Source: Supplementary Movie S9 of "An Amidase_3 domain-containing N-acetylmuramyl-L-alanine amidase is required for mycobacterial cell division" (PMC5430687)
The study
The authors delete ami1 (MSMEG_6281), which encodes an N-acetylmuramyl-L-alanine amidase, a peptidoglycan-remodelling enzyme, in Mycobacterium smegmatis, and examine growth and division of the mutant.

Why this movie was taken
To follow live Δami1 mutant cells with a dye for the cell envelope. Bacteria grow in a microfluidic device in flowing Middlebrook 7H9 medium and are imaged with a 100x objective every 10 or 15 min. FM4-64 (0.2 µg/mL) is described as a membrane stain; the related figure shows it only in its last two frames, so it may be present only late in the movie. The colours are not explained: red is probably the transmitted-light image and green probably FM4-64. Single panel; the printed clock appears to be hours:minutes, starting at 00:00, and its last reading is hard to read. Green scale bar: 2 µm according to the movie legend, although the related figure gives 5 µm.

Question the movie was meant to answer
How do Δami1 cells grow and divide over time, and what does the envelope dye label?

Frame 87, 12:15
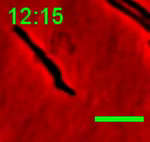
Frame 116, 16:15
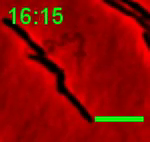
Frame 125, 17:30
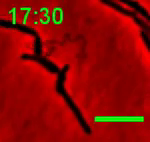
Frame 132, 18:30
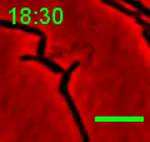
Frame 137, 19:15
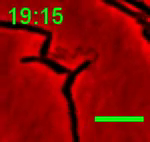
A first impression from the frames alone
The strand-bearing pole seems to be the one daughter pole that does not grow. Seen: the strand leaves the corner that becomes the upper half's new pole. When the junction parts, the root stays with that pole (bright cap from about 25:30). The sister's new pole grows into a spur from about 14:00, while the strand-bearing end stays thick and blunt to about 27:30; the short segment lengthens mainly at its narrow upper end. At the second and fourth junctions and at the spur's base, both sister poles grow. Inference: envelope export and pole growth may compete at one site, with material meant for a new pole leaving as a strand, or the strand may mark a damaged pole. The notes treat the strand as septal waste and do not link it to this pole's later silence.

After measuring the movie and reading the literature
One strand-bearing cell end stays growth-silent
In the one mutant bacterial lineage that could be followed, the cell end keeping the root of a shed envelope strand did not measurably lengthen while its sister end and its own opposite end grew, but a single example cannot show that the strand is the reason.

What is missing comes first: there is one strand-bearing pole, no growth label on it, and no second cell to follow. Cause cannot be tested here.

Mycobacteria grow at their tips, and a new tip normally waits before growing fast. In this Δami1 cell the first mid-cell junction parts badly. A faint strand emerges from one side, beside the corner that becomes the upper half's new end. About 20 frames later the lower half sends out a spur on the other side. A stub stays on the upper half's end. It bridges to the sister for a long time, but when the end swings free the stub, by then bright with FM4-64, goes with it.

The reader's growth claim holds for this pole, 1 of 1. Movie S8 is a cleaner copy of the same field, so it was measured. From S8 frame 84 to 108 the strand-bearing tip stays 15.4 ± 0.7 px from a waist in the same cell; after division near that waist it stays 13.2-14.0 px from the kink to frame 126. Three other ends grow at 0.56-0.80 px per frame. The cell is alive and lengthens at its far end. Frames 61-78 mostly defeated the method because the ends touch; there the claim rests on the eye. Not all new poles were measured, so 'the only one' is unproven. Hours are uncertain because the S8 and S9 clocks differ by 1.5 times.

The reader's explanation cannot be decided. Competition between export and growth is weak by timing, but strand mass was not measured. Blocking by the sister could apply while the ends touch or are tethered; yet the tip stays still for ten frames after release, and in wild type removing sibling contact does not end the lag. The strongest rival is an unusually long ordinary lag: under 20% of wild-type cells take off only after the next division, and a strand-free pole here waited about 14 frames before growing. Against it, this pole stayed still past a second division while the newer pole grew at once. A pole left abnormal by an unresolved septum, with the strand as its mark, fits best but is inference.

The paper already reports material staying on a newborn pole. The passages and figures viewed do not follow that pole's growth; Fig. 6A ends early and the Fig. S8 stills cannot settle it. What remains new is one measured cell. Many strand-bearing and strand-free poles with a Wag31 fusion would decide it.

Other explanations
1. Ordinary but unusually long new-pole lag, strand coincidental (about 35%). FOR: lag is normal and variable, with under 20% of wild-type cells taking off only after the next division (PMC6978421); a strand-free pole here lagged about 14 frames. AGAINST: silence continues past a second division, after which the newer pole grew at once.
2. Export competes with pole growth (about 8%). FOR: same site. AGAINST: by eye, silence outlasts most strand release, and the sister's spur also started only about 20 frames after the strand. Strand mass was not measured, so not excluded.
3. Mechanical block by sister, tangle or neighbours (about 5%). FOR: the pole abuts its sister until about S8 84 and is tethered until about 115, most of the measured time. AGAINST: no growth in the last 10 frames when free; in wild type, removing sibling contact does not end the lag.
4. Measurement artefact (about 2%). FOR: hand-seeded lines, shape landmark. AGAINST: the same movie yields clear growth at three other ends, and total length rises while the strand side stays flat.

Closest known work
PMC6978421 (opened: passages plus 12,000 characters) is the nearest for growth: wild-type M. smegmatis new poles lag a mean 2.9 h; under 20% take off after the next division; contact is not the cause. Same: delayed new-pole growth, landmark method. Differs: no amidase mutant and no shed material; no pole silent past two divisions in the passages read.
PMC5430687 (source, opened at passages) is the nearest for the strand: same cell, attached septal material reported, no pole growth given.
LEFT AS NEW: only that, in one cell, the pole keeping the material did not lengthen while its other end did.
Abstract openings only, not opened: PMC9678360, PMC3438161, PMC10928101, PMC12338722, PMC7064781.

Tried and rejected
Matching S8 to S9 by raw correlation failed because the fields are shifted; events were matched by eye. The distinct-frame detector gave 139 images, not about 126, and was not used. Automatic tip and waist detection failed in most of S8 frames 61-78. The S9 green profile shows the bright tip and a weak upper band, too variable for the main landmark. Opening Movie S5 (DivIVA along the lateral axis) was refused at the movie limit, and S3 and S6 were not opened. Searches for inert or strand-bearing poles found no match in the listed openings. Strand length over time, onset of the sister's spur and the strand's main release period were judged by eye. Growth slower than roughly 0.05 px/frame would be missed.

